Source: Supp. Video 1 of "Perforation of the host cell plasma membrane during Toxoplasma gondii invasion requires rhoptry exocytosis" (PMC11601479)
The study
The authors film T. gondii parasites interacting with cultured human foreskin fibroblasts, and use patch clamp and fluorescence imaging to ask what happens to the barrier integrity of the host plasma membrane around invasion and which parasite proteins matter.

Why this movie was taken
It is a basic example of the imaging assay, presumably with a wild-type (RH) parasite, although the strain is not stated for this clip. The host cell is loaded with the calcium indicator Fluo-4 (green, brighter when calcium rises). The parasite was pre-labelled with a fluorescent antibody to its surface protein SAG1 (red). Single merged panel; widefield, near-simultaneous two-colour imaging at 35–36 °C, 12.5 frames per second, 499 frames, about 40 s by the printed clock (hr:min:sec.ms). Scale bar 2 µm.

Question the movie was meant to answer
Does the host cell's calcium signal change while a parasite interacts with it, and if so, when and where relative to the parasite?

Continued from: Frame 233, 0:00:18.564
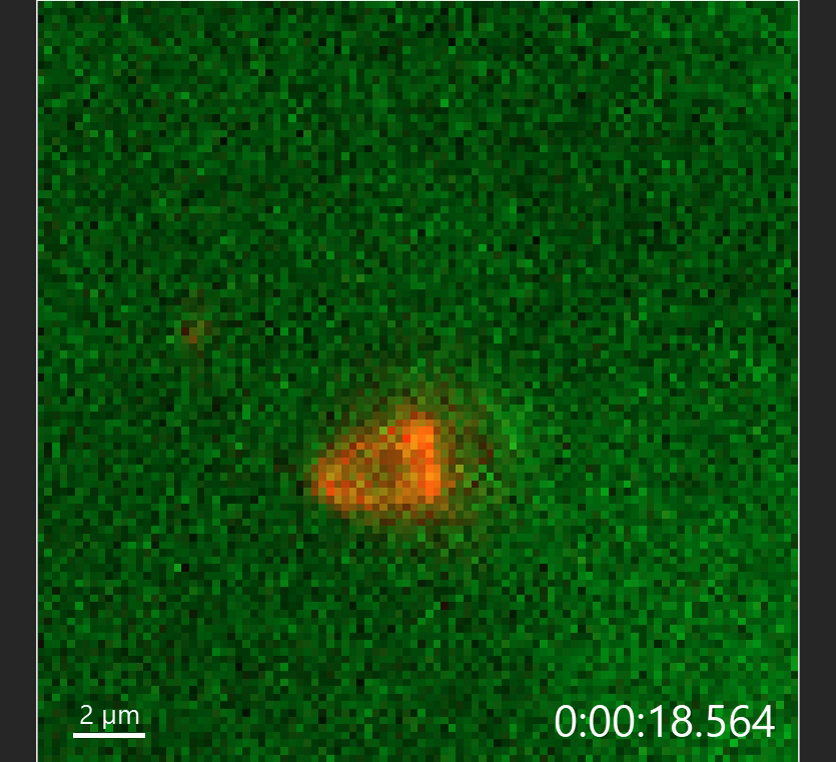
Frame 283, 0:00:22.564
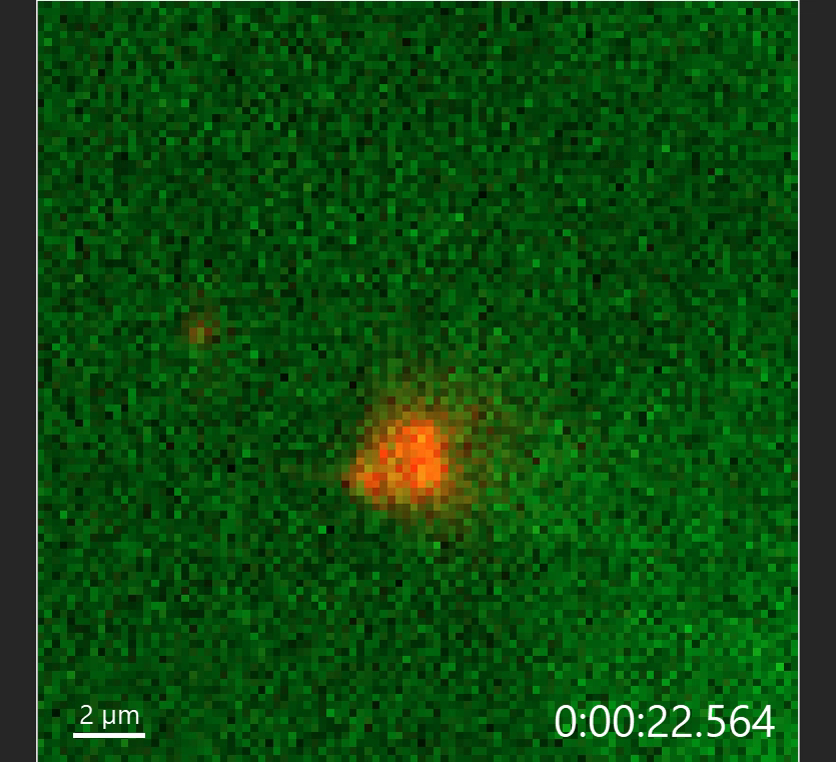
The tachyzoite is still pushing into the host, but its entry has lost more than half its speed. Its rear advances about 1 µm, roughly half of that in the first 1.2 s at near 0.5 µm/s; from about 19.5 s it continues at a steady 0.2 µm/s without stopping. The front edge of the SAG1 label hardly moves, as expected for a junction held by the host, so the labelled part shortens from about 3.6 to 2.7 µm and probably about half the cell is inside. In other work the junction resists passage of the nucleus, which is squeezed to about half its width there (PMC6893294). That could explain the slowing here, but the nucleus is unlabelled.

The hollow SAG1 outline fills in brightly as the exposed surface shrinks, supporting antibody-bound protein being swept rearward and crowded there. Tilting of the tail could also contribute.

The apical Fluo-4 spot fades to about half and broadens into a faint arc, but still moves ahead by about 1 µm. It remains over 5 µm from the rear, so the apex is still going in as the tail advances. No new spreading calcium rise appears beside the junction, so slowing brings no detectable leak.

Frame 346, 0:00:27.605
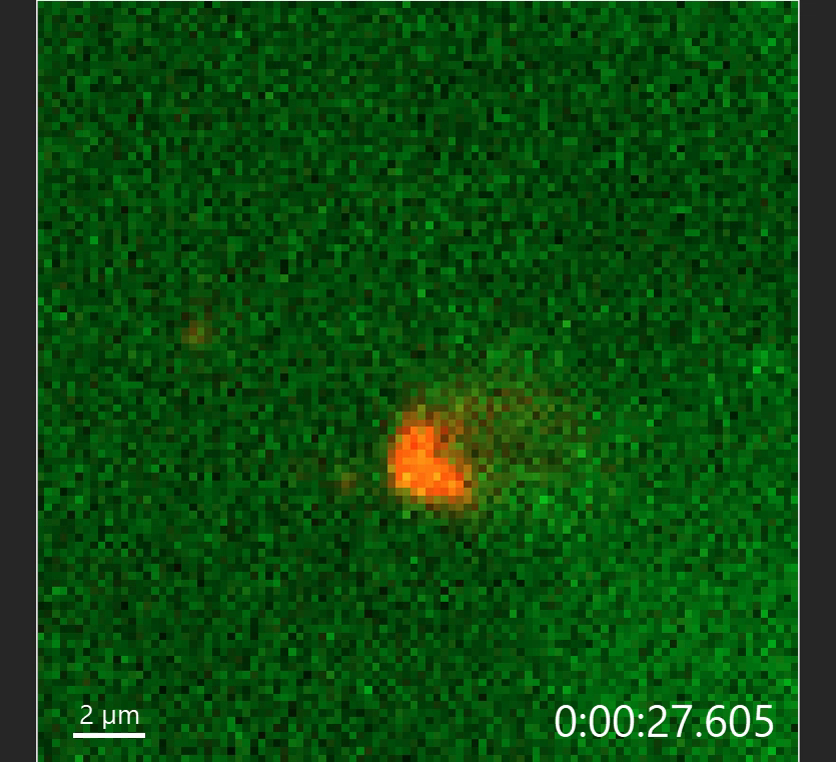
The tachyzoite has drawn in most of its body, but entry has slowed to a crawl. The exposed SAG1-labelled rear shortens from nearly 3 µm to about 2 µm, mostly between 23.4 and 25.1 s. It then creeps by only about 0.1 µm/s while becoming a dense, lopsided wedge, which fits antibody-bound SAG1 crowding behind the junction. The wedge's skew suggests the tail is pivoting or twisting, and in other work a posterior twist accompanies vacuole closure. Here the tail is still outside, so closure is not shown. A second labelled speck stays where the tail tip was, supporting shedding of surface material.

Ahead of the wedge, a faint SAG1 outline now curves about 3–4 µm into the host, probably the internalised body. The junction therefore probably holds back most of the label but lets some through.

The Fluo-4 arc moves on with the apex and becomes a faint, broad rim in front of and beside this outline. SAG1 label there is too weak for bleed-through to explain it. It could be host cytoplasm pushed aside by the parasite, dye in or around the new vacuole, or slightly raised local calcium. It does not spread, so the slow final phase causes no detectable leak.

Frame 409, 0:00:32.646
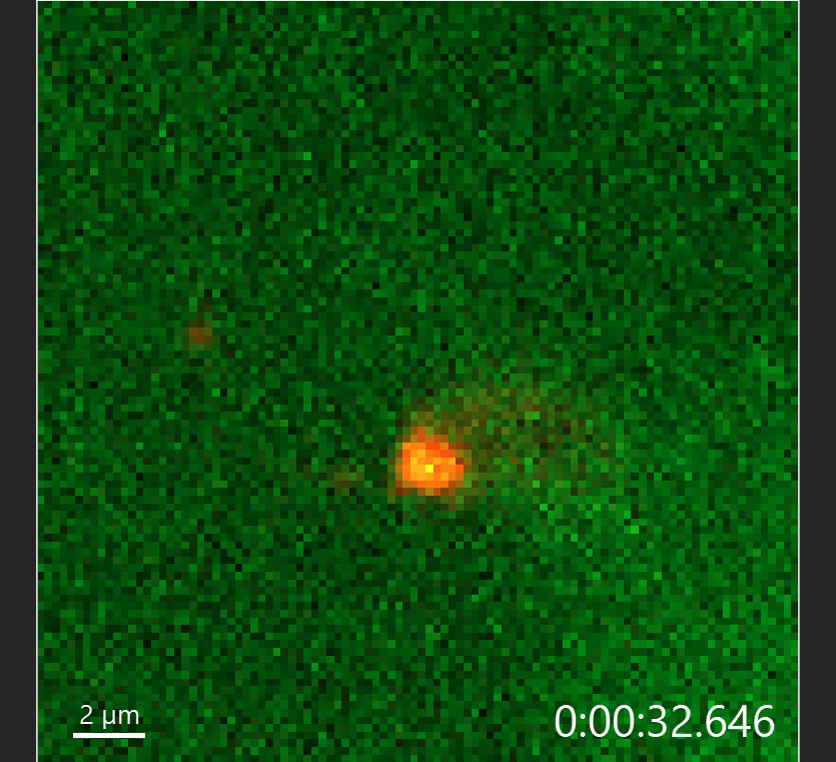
The tachyzoite is very nearly inside, and its last exposed surface is gathering into a compact cap at the tail. Over 5 s the skewed SAG1 wedge loses its side lobe and rounds up gradually, its longer side shrinking from roughly 2.3 to 1.9 µm, while its rear edge moves in only about 0.2 µm. Narrowing around a dense core fits the junction sweeping antibody-bound SAG1 to the posterior and tightening there, though rotation of the tail toward the viewer could contribute.

The faint SAG1 outline ahead is now a more complete oval, reaching about 4.5 µm beyond the cap. Cap and outline together span about 6.5 µm, one parasite length, which strengthens its reading as the internalised body. A slight advance or levelling of the front may explain its greater reach.

The cap persists, so vacuole closure and separation are not shown. The faint Fluo-4 rim stays around the front of the body, only slightly stronger, while the cytoplasm beyond remains at rest, so no calcium is spreading from it. The Fluo-4-channel signal in the cap's core rises further, but it tracks the densest label and is probably bleed-through; SAG1 itself is too bright there to show further brightening.

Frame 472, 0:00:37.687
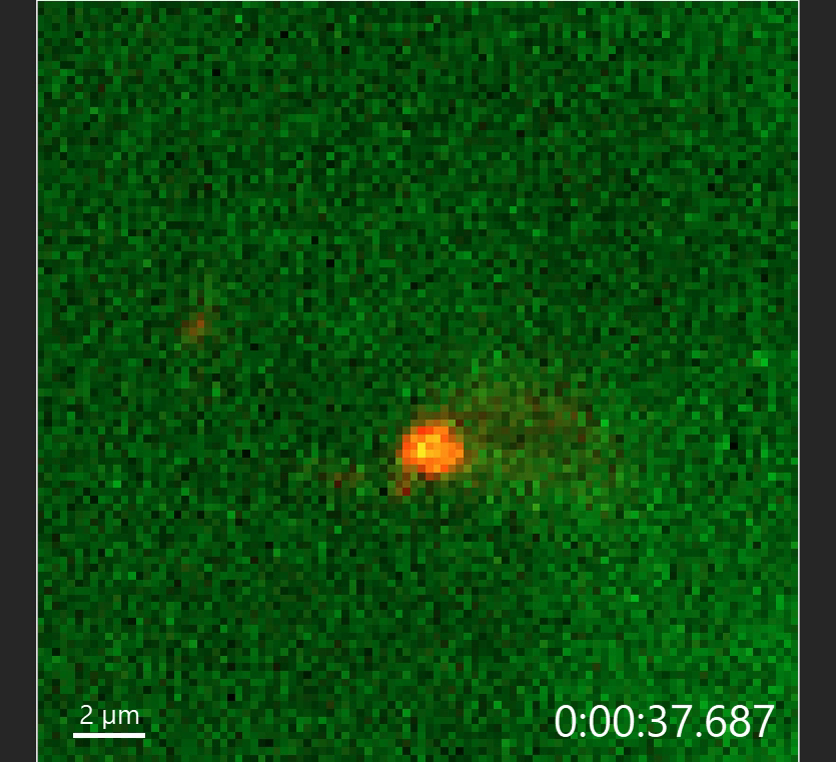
The tachyzoite is probably in the last stage of entry, with its body in the host while its tail cap settles and turns. The dense SAG1 cap shifts about 0.35 µm, mostly in the first 1.7 s, and then creeps, becoming slightly smaller and rounder. The shift runs largely across the body axis, and the faint outline ahead keeps its reach, so this looks like the tail pivoting rather than further driving in. In other work a terminal twisting motion helps complete vacuole formation (PMC9181098), and that is possible here.

As the cap moves, a small SAG1-labelled tag stays at its former rear corner, near the older speck. This supports antibody-bound surface material being shed at the tail, though a thin tether could look similar.

The cap has not detached from the outline, so closure remains unproven. The faint Fluo-4 rim around the front of the body persists almost unchanged and the cytoplasm beyond stays near rest. The only host-wide calcium response so far is the brief rise before visible entry, so the tail's settling opens no detectable leak.

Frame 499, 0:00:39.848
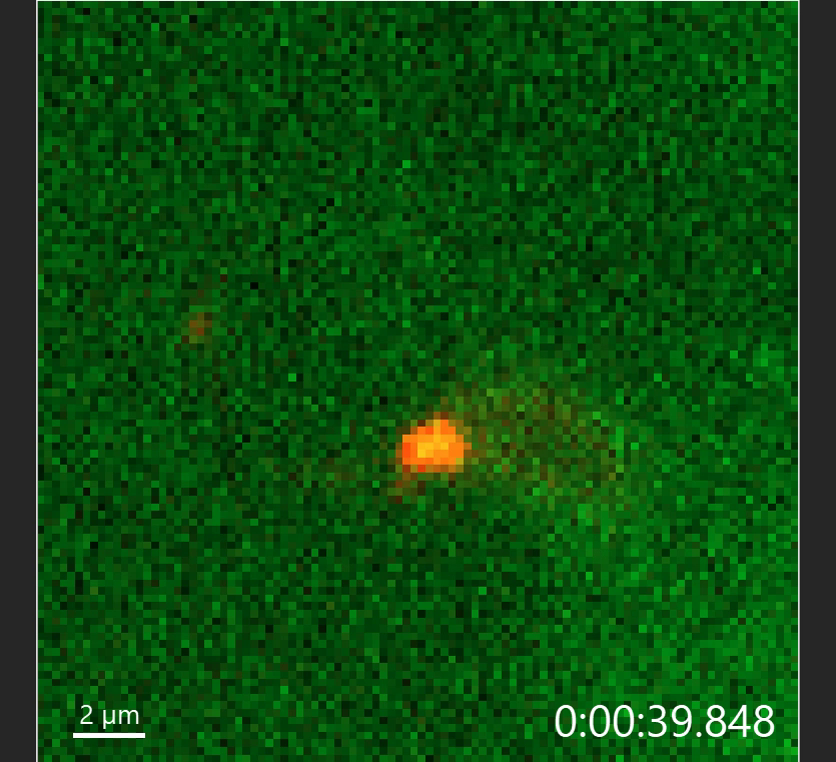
The tachyzoite has come almost to rest, with its body in the host and its tail still gathered at the entry site, so closure of the vacuole remains unproven. Over 2.2 s the dense SAG1 cap drifts by only about 0.1 µm, with flicker-sized changes in shape. The faint SAG1 outline keeps its curve and still reaches about 4.5 µm ahead. The pivot in the last note has therefore not continued as a clear twist, and no gap opens between cap and body to show separation. The small tag stays joined to the cap's rear corner, so a tether is as plausible as fully shed material.

Fluo-4 shows no new rise beside the cap. The faint rim around the front of the body is still there and steady; its persistence without spreading suits displaced cytoplasm or trapped dye better than a second calcium pulse. In this movie, the host's only clear spreading calcium rise began between 7.1 and 7.2 s at and just ahead of the apical end, several seconds before entry became visible, and decayed within about 2 to 3 s. This suits a brief apical breach followed by entry without a detectable leak, although local store release cannot be excluded from Fluo-4 alone.

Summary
A *Toxoplasma* tachyzoite glides with its actin-myosin motor, attaches by its apical end and drives itself through a moving junction into a host-derived vacuole. Here the parasite pivoted on a resting fibroblast until about 5.2 s, then flipped abruptly and glided along its own curve at about 2 µm/s. Its tip nearly stopped around 7 s. Host Fluo-4 rose at and just ahead of the tip from about 7.2 s, spread within 160 ms and was largely gone by 9.8 s, as expected if calcium entered briefly and was then diluted, buffered and pumped out. Within about 0.3 s of the onset a compact Fluo-4 spot stood out at the parasite's apex, and it outlasted the host rise.

Entry probably began around 12.5–14 s, when the spot passed the front edge of the SAG1 label. The rear then advanced at about 0.5 µm/s while that edge stayed nearly fixed, probably at the junction. From about 19.5 s entry slowed to roughly 0.2 µm/s, and after about 25 s to a crawl. By 32.6 s the remaining label was a dense tail cap, with a faint outline of the body ahead and a faint Fluo-4 rim around its front. The cap pivoted slightly and settled by 39.8 s; vacuole closure was not shown.

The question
Yes, host calcium changes, but the movie answers only partly, because it shows one parasite and not the calcium source. The host rests at 6.801 s, shows a local rise by 7.201 s and a broad one at 7.361 s, fades by 7.762 s and has almost recovered by 9.842 s. The rise starts in contact with the apical tip, extending about 3 µm ahead, and its brightest part then moves to 3–4 µm away. It precedes visible entry by roughly 5–7 s. No second spreading rise appears during entry or through 39.848 s. A brief apical breach fits best; local store release remains possible, and Fluo-4 could miss a very small leak.

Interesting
1. Apical Fluo-4 spot. It emerges while the host transient is still bright, strengthens until about 13 s, and rides 5–6 µm from the rear as the apex enters, fading into an arc after about 19 s. The study's other clips show a similar spot soon after the host transient with Fluo-4 or Cal-520. In the clip of a parasite that fails to invade, a fainter one also appears and moves with the parasite. Host dye taken into the parasite's tip fits this best; host cytoplasm or vacuole at the apex remains possible. The signal is certain, its source is not. A calcium-insensitive host dye plus a parasite-expressed calcium sensor would separate these.

2. Incomplete SAG1 stripping. Most label gathers in the tail cap, yet a faint outline persists ahead. The junction may act as a leaky sieve, and antibody cross-linking may promote the cap. I am moderately confident. Directly labelled Fab fragments and a junction marker such as RON4 would test this.

3. Entry slows without a new calcium rise. Slowing begins when roughly half the body is inside and deepens later. Nuclear squeezing at the junction (known from PMC6893294), host cortical resistance or falling motor force could explain it; tilt makes the depth uncertain. The slowing is certain, its cause unknown. Imaging the parasite nucleus, RON4 and host actin in three dimensions could distinguish these.

4. Fluo-4 rim around the body inside. A faint, steady rim follows the apex and remains to the end, too strong for bleed-through from SAG1. Displaced host cytoplasm, dye in or around the vacuole, or mildly raised local calcium could produce it. A second, calcium-insensitive dye would tell volume from calcium.

